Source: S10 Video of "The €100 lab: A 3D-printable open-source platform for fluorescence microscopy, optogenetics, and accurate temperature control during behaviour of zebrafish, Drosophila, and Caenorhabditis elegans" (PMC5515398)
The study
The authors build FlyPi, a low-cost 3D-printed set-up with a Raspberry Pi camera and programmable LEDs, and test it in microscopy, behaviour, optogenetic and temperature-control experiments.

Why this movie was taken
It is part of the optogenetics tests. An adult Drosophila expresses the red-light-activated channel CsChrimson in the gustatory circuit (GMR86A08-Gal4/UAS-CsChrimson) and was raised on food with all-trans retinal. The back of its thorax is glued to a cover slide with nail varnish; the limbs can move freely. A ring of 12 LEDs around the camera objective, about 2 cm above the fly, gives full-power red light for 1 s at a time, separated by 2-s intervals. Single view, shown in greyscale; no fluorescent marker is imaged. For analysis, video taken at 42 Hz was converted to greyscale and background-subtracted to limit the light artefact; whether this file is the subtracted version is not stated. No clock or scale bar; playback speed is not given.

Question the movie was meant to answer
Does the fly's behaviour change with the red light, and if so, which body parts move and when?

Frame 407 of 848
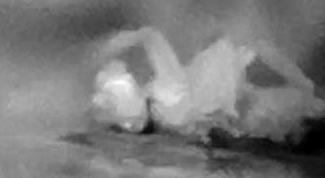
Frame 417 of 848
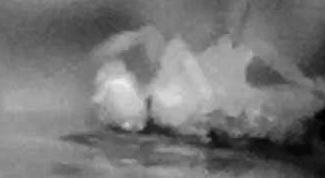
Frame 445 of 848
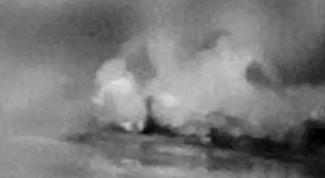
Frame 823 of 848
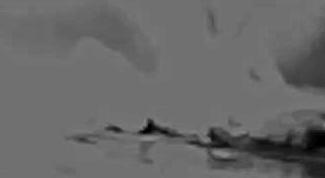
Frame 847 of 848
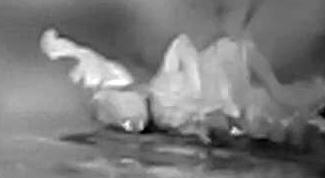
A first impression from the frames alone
After the sixth pulse the proboscis stays out far longer while the legs go quiet. Seen: the proboscis stretches further and straighter than before, is held about 0.3 s after light-off near frame 730, and is not folded until about frame 769, nearly 1 s after light-off. Pulses 1-5 were followed by folding within about 0.3-0.5 s. The legs fall still late in this pulse and remain quiet to frame 809. Established knowledge: Chrimson closes in tens of milliseconds (PMC5931537). Inference: the extra time probably reflects persistent feeding-circuit activity or weak retractor drive. Leg quieting at the same time resembles the suppression of locomotion during feeding and could be a switch of behavioural state.

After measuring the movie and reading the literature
One slow proboscis folding after the sixth flash
After one of six complete red-light flashes, the sixth, a glued fruit fly with light-activated taste-circuit neurons took about twice as long as usual to fold its proboscis while its legs were still, but the same leg stillness also followed a quick folding, so the two are not shown to be linked.

The cause cannot be tested here: there is one fly, six complete pulses, no control without the channel and no neural or muscle recording. What can be said is as follows.

A fly glued by its back extends its proboscis in each one-second pulse of red light that drives the GMR86A08 gustatory neurons. The first reader noticed that after the sixth pulse the proboscis stayed out longer while the legs were still. Both facts hold, in one pulse of six.

The pulses recur about every 122 frames and pulse 6 has normal length. The tip fell to near rest 0.43, 0.33, 0.19, 0.38, 0.43 and 0.71 s after light-off in pulses 1-6, and pulse 6 stays slowest whatever threshold is used. The initial hold is not special, since pulse 5 held almost as long. The fold itself was slow: 14 frames against 6-10 in the pulses where it could be timed. The proboscis was barely longer (1-6%) but was raised higher, to 64 degrees against 44-50, during the last 0.4 s of light.

The legs settled before light-off and stayed at their resting level until the next pulse.

The proposed link is weak. The legs went just as still after pulse 2, following a quick fold, and were equally still before the first light. Late in pulses 4 and 5 they slowed without a slow fold. Stillness is therefore at least partly this fly's resting condition. Leg motion does not significantly predict folding time, though six pulses could not exclude it. In pulse 7 the legs moved again and the usual bent pose returned.

Posture before light-off ranks better with folding time (rho 0.82, p=0.04), but I tested this afterwards, and without pulse 6 it is not significant. The channel's closing time, about 25 ms in cultured cells, explains neither 0.7 s nor the ordinary 0.2-0.4 s; circuit decay, muscle action and mechanics remain untested. Retraction is potentially active. Sugar pathways recruit walking-halt neurons, but on a branch separate from that for extension.

The paper says only that extension was reliable. Its Fig 5H appears to plot these same six pulses in a fixed circle; the sixth trace falls early because the tip leaves the circle, then shows a broad tail. S1 Fig is unrelated. Variable extension duration is already known.

Verdict: one real slow fold with a coincident rest of the legs, most likely ordinary variation. Many pulses in several flies, scoring posture at light-off, would decide it.

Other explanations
1. Posture or mechanics: a higher, straighter proboscis takes longer to fold, or retractor drive is weak (about 22%). For: tip elevation before light-off ranks with folding time (rho 0.82, p=0.04, n=6, uncorrected, tested after the fact), and the posture comes first. Against: without pulse 6 it is rho 0.68, p=0.20; posture may itself reflect stronger drive.
2. Feeding-like state: circuit activity outlasts the light and suppresses the legs (about 18%). For: the legs settle in the light, before the long fold; Chrimson closes in about 25 ms, so the channel alone does not explain 0.7 s; sugar pathways recruit halting neurons. Against: leg quiet also follows a quick fold; it outlasts the folded proboscis by about 1 s; the fly is equally quiet before any light; legs move during most of the other extensions, though they slow late in pulses 4 and 5 (0.135, 0.150) without a slow fold. The glued fly is not walking.
3. Active legs hasten folding, by contact or arousal (about 8%). For: pulse 3, with most late leg motion (0.273), folded fastest. Against: pulse 4 folded with no visible foreleg contact. In pulse 5 a faint dark streak lies beside the proboscis at 619-621, so contact there is not excluded.
4. Light or camera artefact (about 2%): pulse length and contrast recovery are normal; grey frames hide about the first 4 frames after light-off.

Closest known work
Nearest: PMC5715132 (opened, passages read). Same measure, tip-to-eye distance over time; mean extension duration 0.30 s in one control group, slower and more variable with mutant LRRK2 in dopamine neurons. Differs: sugar stimulus, compared between flies. Left as new: one within-fly slow fold after a light pulse, with posture and leg record; no mechanism.
PMC5315463 (opened, passages read): motor neurons for each extension step, retraction potentially active through MN1; silencing the line including MN1 did not clearly impair retraction. No folding time after pulses or leg record in the passages read.
PMC7316511 (opened, passages read): proboscis motor neurons; notes that passive joint forces can aid movement, citing insect legs. No slow fold in the passages read.
PMC11446846 (opened, passages read): sugar sensing recruits halting neuron FG on a branch separate from extension; silencing FG or BB leaves extension unchanged.
PMC9292995 and PMC8104954 (opened, keyword searched): no hit for 86A08.
PMC5931537 (opened): Chrimson off time constant 24.6 ms in cultured cells.
Not opened: Mann, Gordon and Scott 2013 (feeding versus locomotion), seen only as a reference; the id I tried was unavailable.

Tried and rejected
The first tip tracker failed on blank grey frames and was rewritten. It still misplaces the tip in a few low-contrast frames (+2 to +4) and when a leg crosses; crossing times therefore need several frames in a row below the limit. Fixed-ROI brightness was rejected as a folding measure because the tip leaves the ROI and camera contrast recovers over the same frames. Trend with pulse number and correlation with leg motion: not significant at n=6. My first estimate that the fold itself took 18 frames against 5-10 was replaced by the measured 14 against 6-10. Only alternate frames were available, so times are good to about 0.05 s.

